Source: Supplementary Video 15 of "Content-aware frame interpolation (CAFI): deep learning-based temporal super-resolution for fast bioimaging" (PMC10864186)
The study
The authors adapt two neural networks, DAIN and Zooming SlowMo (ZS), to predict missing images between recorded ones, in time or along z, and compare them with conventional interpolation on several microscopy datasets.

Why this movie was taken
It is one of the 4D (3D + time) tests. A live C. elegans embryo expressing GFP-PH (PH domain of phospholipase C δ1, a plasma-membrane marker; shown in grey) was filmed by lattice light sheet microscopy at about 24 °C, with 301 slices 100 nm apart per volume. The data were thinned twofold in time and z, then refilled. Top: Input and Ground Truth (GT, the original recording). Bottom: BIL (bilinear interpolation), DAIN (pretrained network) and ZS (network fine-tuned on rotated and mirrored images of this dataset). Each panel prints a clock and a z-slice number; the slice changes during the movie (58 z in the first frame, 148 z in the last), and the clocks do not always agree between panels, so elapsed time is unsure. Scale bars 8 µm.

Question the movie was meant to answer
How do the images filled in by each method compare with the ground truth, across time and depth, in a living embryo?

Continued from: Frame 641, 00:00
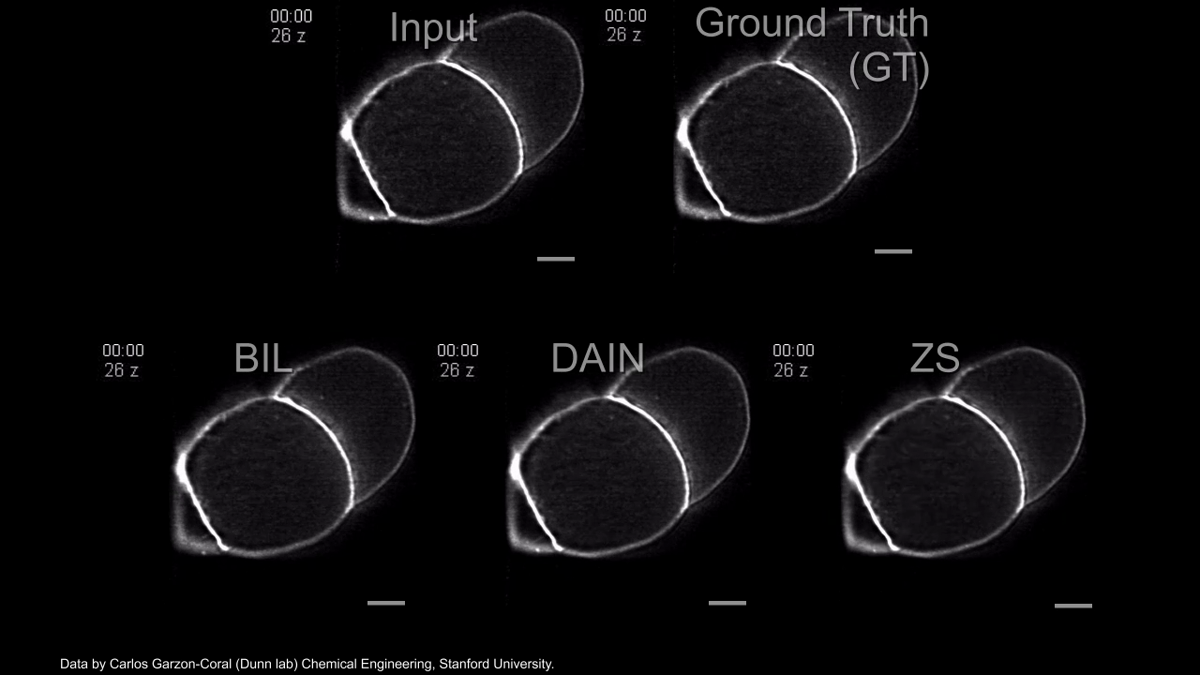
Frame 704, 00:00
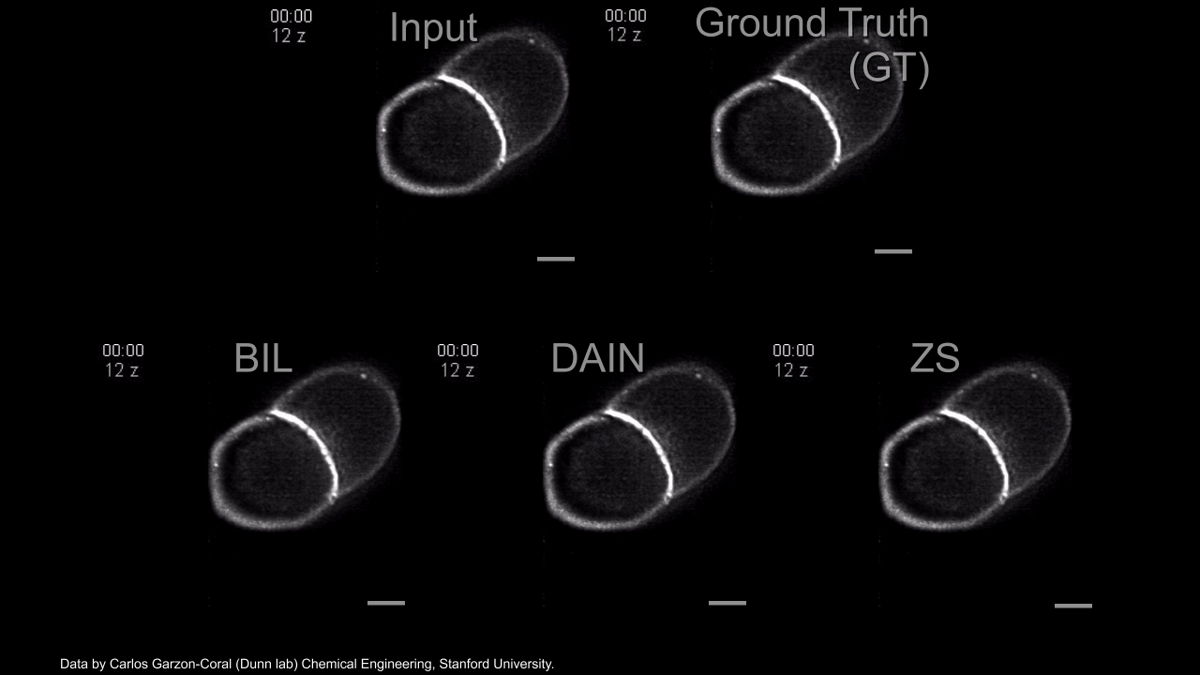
Time is still held at 00:00, so the embryo is not changing; going from 26 z to 12 z takes the view toward its cap, down to two cells. The left cell tapers to a tip that breaks into bright spikes and pockets at 23 to 21 z and is almost gone by 19 z, probably its ruffled outer membrane grazed where the cell ends. Such folds already exist in a whole cell, so ruffling here need not signal division.

The disc-bearing cell shows no furrow at these levels and still bows into putative P2. Its outer rim broadens and softens toward 12 z, as expected when the plane skims a curved membrane.

A hollow ring sits on the P2 side of the contact at 23 to 17 z and fades by 14 z. It is separate from the disc, and could be an internalised vesicle or a protrusion pushed in from the disc cell. Scattered GFP-PH puncta within the disc cell are probably small vesicles, perhaps endocytic.

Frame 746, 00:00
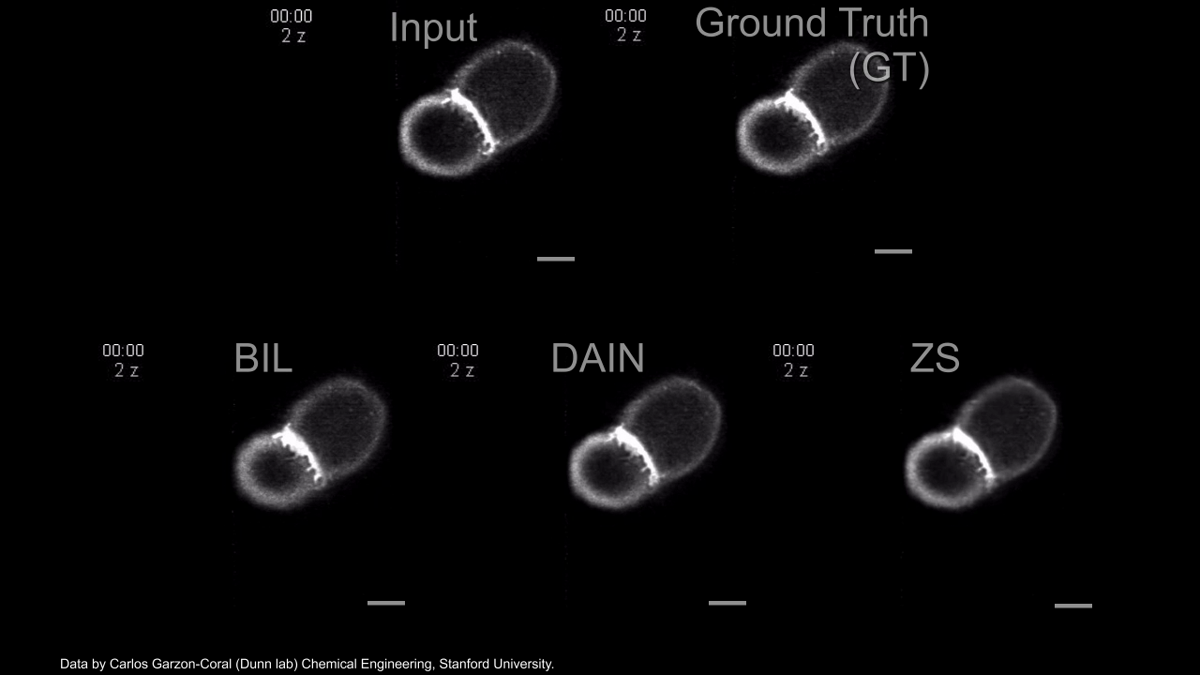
The embryo is still held at 00:00, so going from 12 z to 2 z reveals the end of the two remaining cells rather than movement. The disc-bearing cell tapers faster than putative P2, and its GFP-PH rim becomes a broad, soft band, consistent with a shallowly curved cap. P2's rim stays thinner, so its wall is probably steeper here, although less membrane marker cannot be excluded. Neither cell shows a furrow, as before.

The main new feature is their contact: a smooth bow down to about 7 z, it frays from 5 z, and by 2 z short spikes and tiny loops project into the disc-bearing cell. These are probably small folds or protrusions near the contact's edge, where the two surfaces part, with oblique sectioning adding to their apparent thickness. Such folds could store membrane for later cleavage, but a still moment cannot show that. ZS smooths away much of this fringe at 2 z, so its cleaner contact should not be read as a smoother membrane.

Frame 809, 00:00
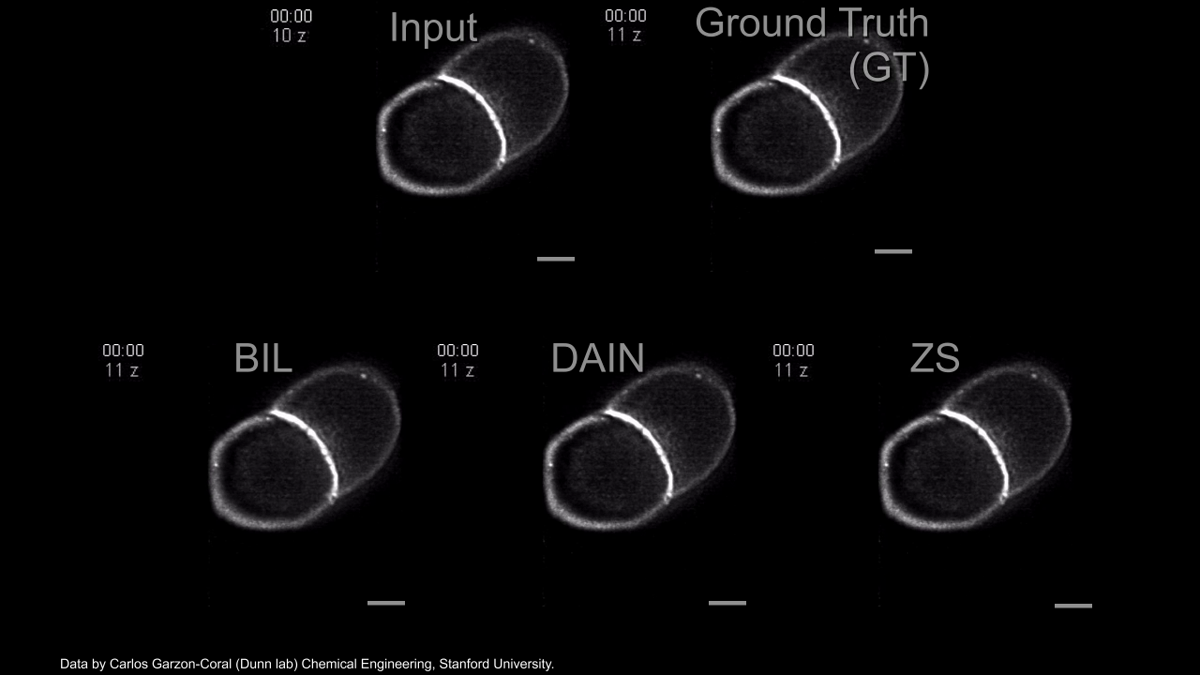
The embryo is still frozen at 00:00. The view reaches the last slice, 0 z, then turns back to 11 z, so the contact's apparent smoothing on the way back is depth, not repair. At 0 z the disc-bearing cell appears as a mottled patch of GFP-PH, its cap seen almost face-on. Its contact with putative P2 is reduced to a few branched spikes between the two rounded surfaces. The fringe persists at 4 z but gives way to a nearly continuous bow by 9 to 11 z, supporting folds or short protrusions concentrated where the cells part.

Putative P2 shrinks less and still shows an interior at 0 z, so it probably continues beyond the recorded volume. Its outer rim is about half as bright as the disc-bearing cell's at 5 to 11 z, yet the two rims matched within about 20% at 27 to 58 z. The contrast is therefore local to this end of the embryo, which argues against P2 having less PI(4,5)P2 overall. Extra folds on the disc cell's cap, wall angle or uneven illumination could each produce it. A punctum near P2's outer edge at 6 to 11 z may be a vesicle.

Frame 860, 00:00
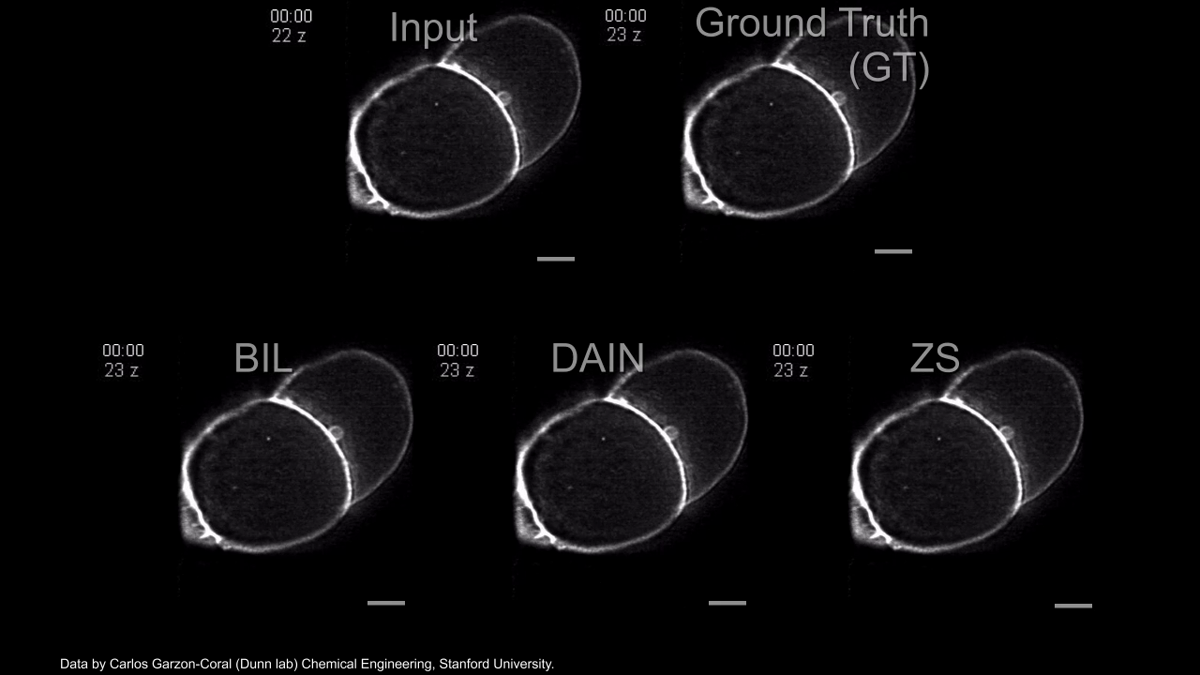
The embryo is still held at 00:00, and going from 11 z to 23 z takes the view back toward its middle. The left cell reappears as bright grains at 20 z, then as a small corner with branching spikes along its contact with the disc-bearing cell by 23 z. The same fringe marked the edge of the P2 contact, so folds probably collect wherever two blastomeres part. This refines my earlier reading of a grazed outer surface.

The small body on putative P2's side is faint at 13 z, a hazy cap at 15 z, a clear ring at 18 to 21 z and dimmer at 23 z. That suggests a closed, membrane-lined sphere, favouring a vesicle. It touches the contact from 20 z, however, so a bud from the disc-bearing cell remains possible.

The GFP-PH puncta in the disc-bearing cell come and go within a few slices, as small vesicles would. Its rim sharpens as its wall steepens, with no furrow.

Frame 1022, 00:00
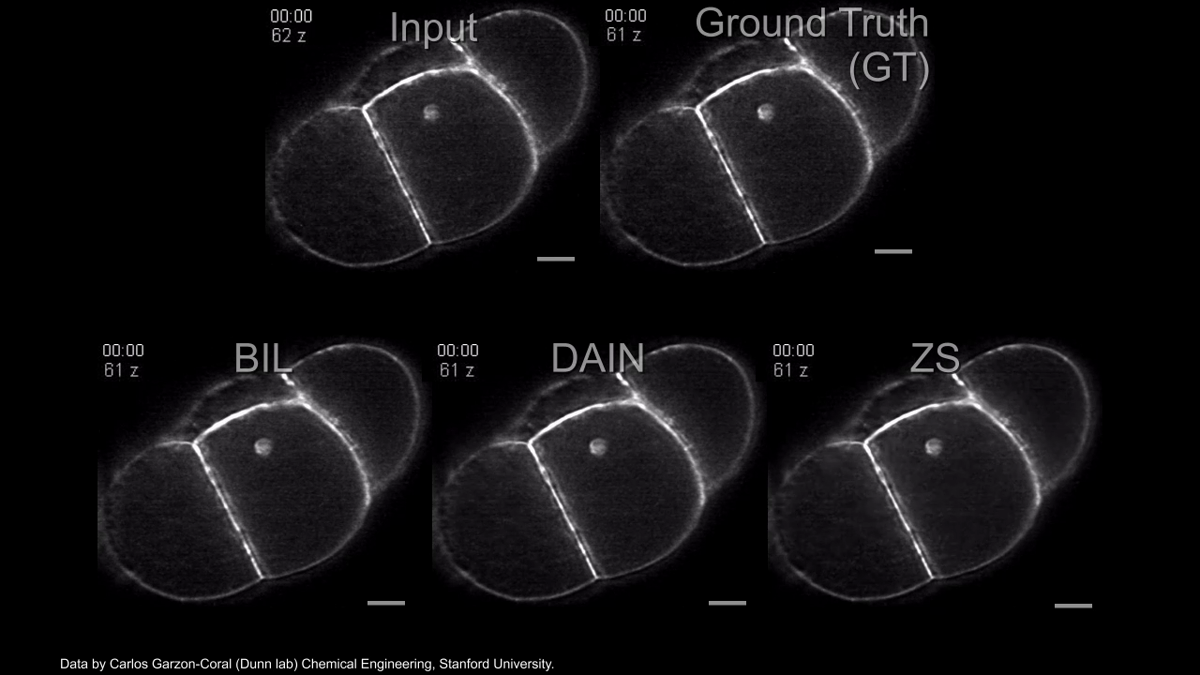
The embryo is still held at 00:00, so going from 23 z to 61 z reassembles the four-cell arrangement rather than showing growth. The left cell widens from a corner to a rounded blastomere. No furrow appears beside its contact with the disc-bearing cell, so both still look whole.

The body on putative P2's side is gone by 29 z, supporting a closed vesicle or rounded bud. The larger disc is a thick-rimmed ring at 48 z and a grainy, filled disc at 61 z. This fits a membrane-lined sphere cut through its middle and then near its far side, still consistent with an engulfed polar body, though labelled contents are possible. The bright speck at 42 z lies off to one side, so it is probably a separate vesicle.

Beads along the disc cell's outer surface from about 33 z lie exactly where putative EMS opens by 48 to 61 z, supporting the reading of them as EMS's folded margin. At 61 z both main contacts look beaded, from membrane texture or weaker deep signal.

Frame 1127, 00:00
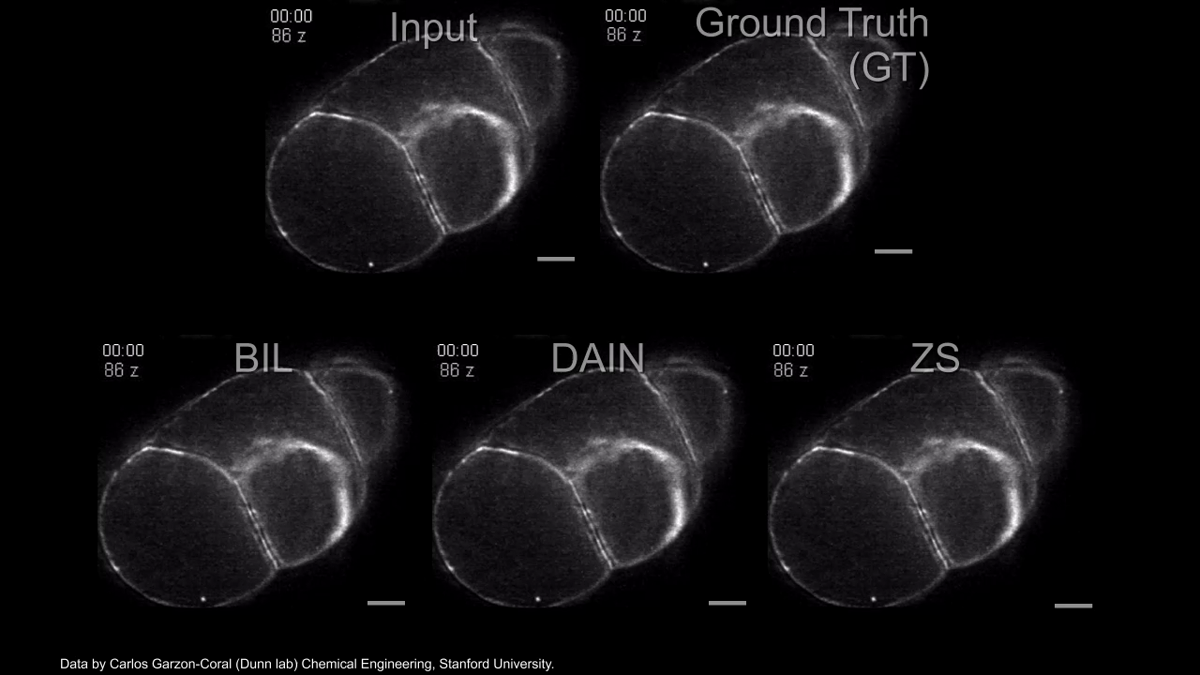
The embryo is still held at 00:00, so going from 61 z to 86 z shows how its cells stack, not movement. Putative EMS widens beneath the disc-bearing cell, whose profile shrinks behind a broad, hazy GFP-PH band, as a contact sloping through the plane would appear. By 86 z, EMS reaches down between that cell and putative P2. The disc-bearing cell therefore meets P2 only at shallower levels, which fits ABp; in other work, P2 signals to ABp through Notch at this contact.

The disc is gone by 65 z, but the left cell contains a separate hollow ring at 74 to 81 z, gone by 86 z. Two such bodies weaken my polar-body reading, since usually only the second polar body is internalised; either could be a large vesicle.

The contact between the left and disc-bearing cells resolves into two parallel membranes, also in the ground truth, probably with a narrow fluid gap. This supports two separate, whole cells.

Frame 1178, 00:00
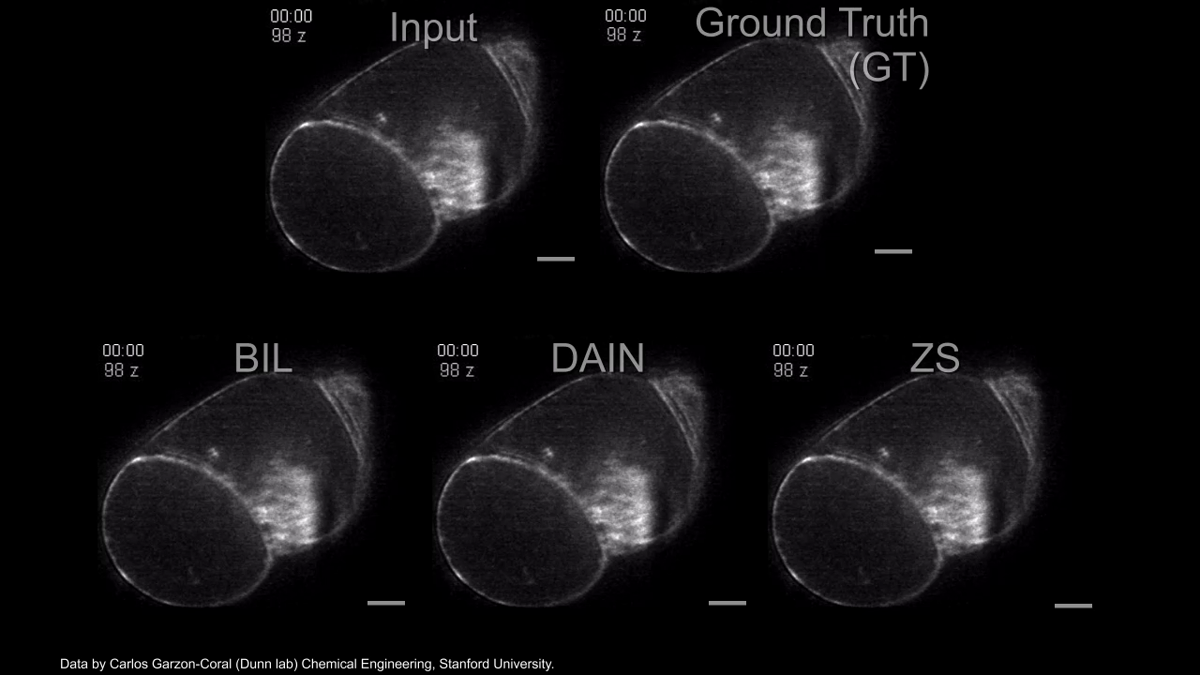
The embryo is still held at 00:00, so going from 86 z to 98 z reaches the underside of the disc-bearing cell, where it rests on putative EMS. Its dark interior narrows slowly to 94 z, then fills with GFP-PH within about four slices, leaving a streaked patch by 98 z. So abrupt a floor suggests a flattened contact cut nearly face-on, as when two tense cells press together. The streaks could be shallow membrane folds, though their alignment with the horizontal scan noise makes part of that texture uncertain.

The double membrane beside the left cell disappears as its partner's interior ends, and the patch of floor still separates the left cell from EMS there; elsewhere the two already touch. The left cell stays a smooth, unfurrowed oval, consistent with ABa contacting EMS. Putative P2 shrinks to a hazy, grainy crescent, probably near its cap, with paired membranes still dividing it from EMS.

Puncta in EMS at 92 to 94 z, and a small cluster in EMS near the left cell at 98 z, are probably vesicles or short membrane folds.

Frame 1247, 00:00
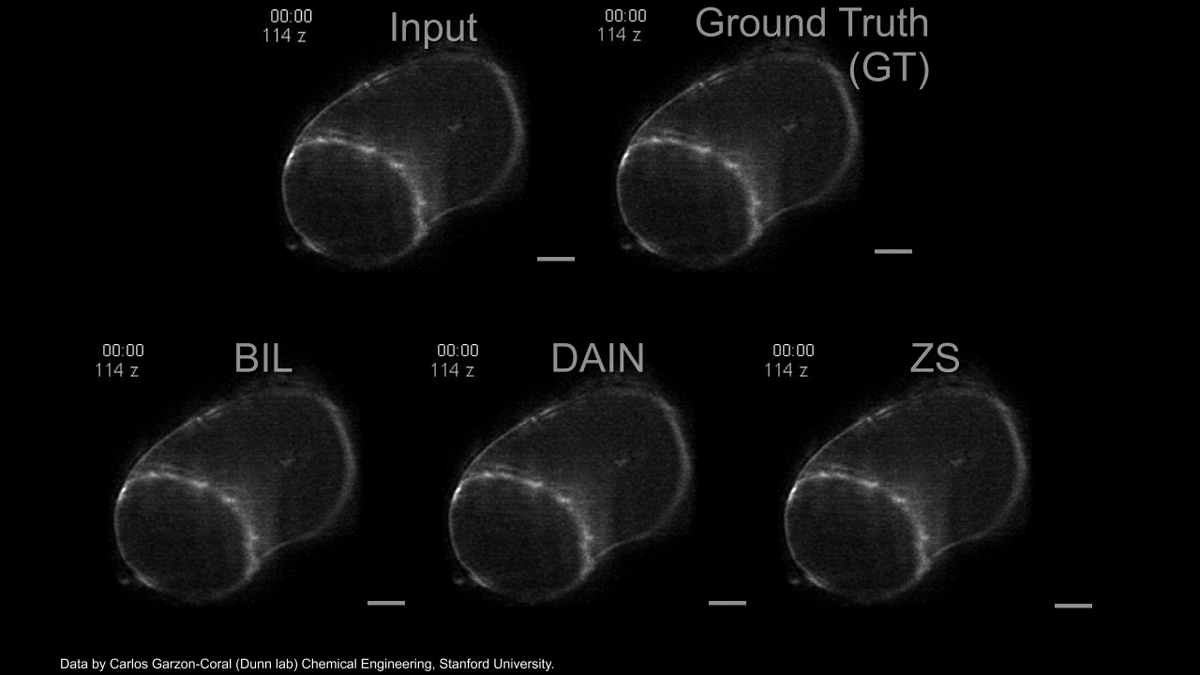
The embryo is still held at 00:00, so going from 98 z to 114 z leaves only two cells, the left cell and putative EMS, through depth rather than movement. The GFP-PH floor of the disc-bearing cell shrinks toward the left cell and fades to haze by about 109 z, so its lowest part probably tucks into the junction between the other two. Putative P2's crescent disappears over the same levels, leaving EMS with a single broad rim.

The contact between the left cell and EMS changes from a smooth line to a beaded one with dark pockets and stretches of paired membrane. This supports folds and small fluid gaps where blastomeres part. The left cell remains unfurrowed. A spur on EMS's free surface at 106 to 111 z is probably another short fold, and the left cell's punctum at 106 z a vesicle. A faint branched thread appears deep inside EMS from about 112 z, perhaps a membrane tubule, although GFP-PH alone cannot identify it.

A small round body rests outside the left cell from 103 z. It could be the first polar body, which normally stays beneath the eggshell, or a fragment of debris.

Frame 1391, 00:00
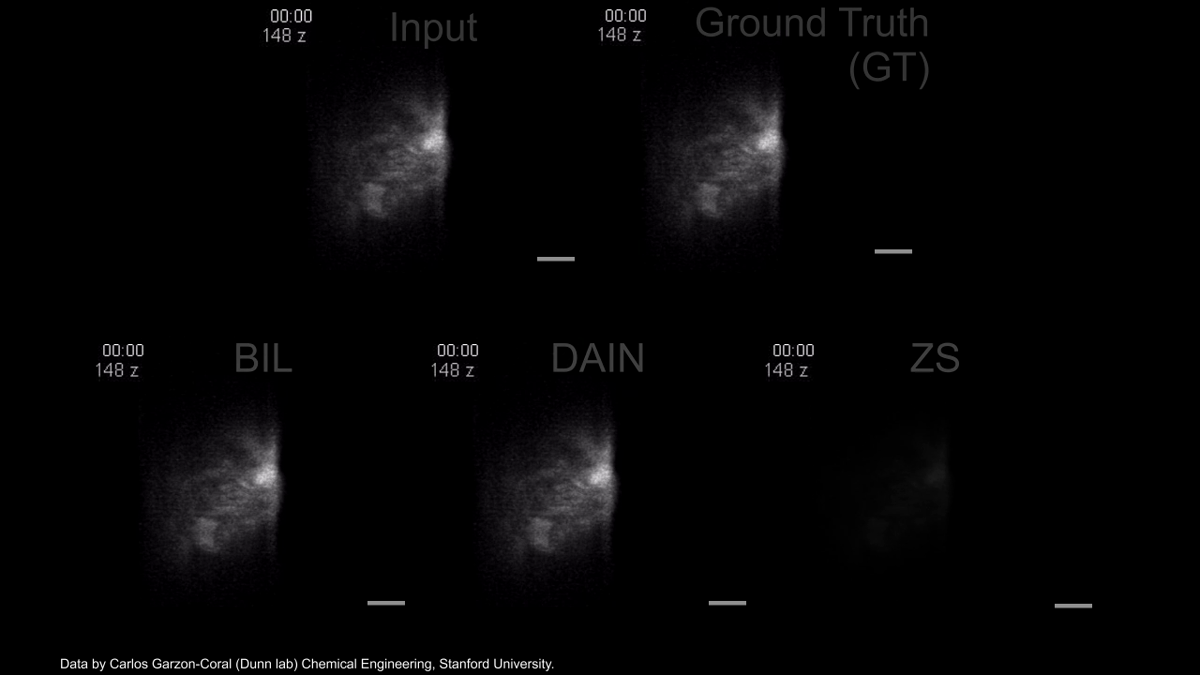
The embryo is still held at 00:00, so going from 114 z to 148 z reaches the end of its last two cells rather than showing them shrink. The left cell (putative ABa) tapers evenly without a furrow, and its dark interior gives way to a streaked patch of GFP-PH by 136 z, its cap cut nearly face-on. Its contact with putative EMS frays and carries a bright spur at 116 to 131 z, again placing folds where two blastomeres part.

EMS reaches deeper. Its faint branched thread is clearest at 118 z and gone by about 122 z, a slim structure lying free of the cell surface. At 142 z bright folds line the edge once shared with the left cell, and by 148 z only mottled membrane remains, probably its floor, with a brighter patch that could be another fold. No furrow appears in EMS at these levels, so it also looks undivided.

The small outer body is no longer distinct by 119 z, leaving polar body or debris unresolved. The abrupt straight side of EMS is probably the recorded volume's limit, and ZS's dimness at 148 z comes with the closing fade, not marker loss.

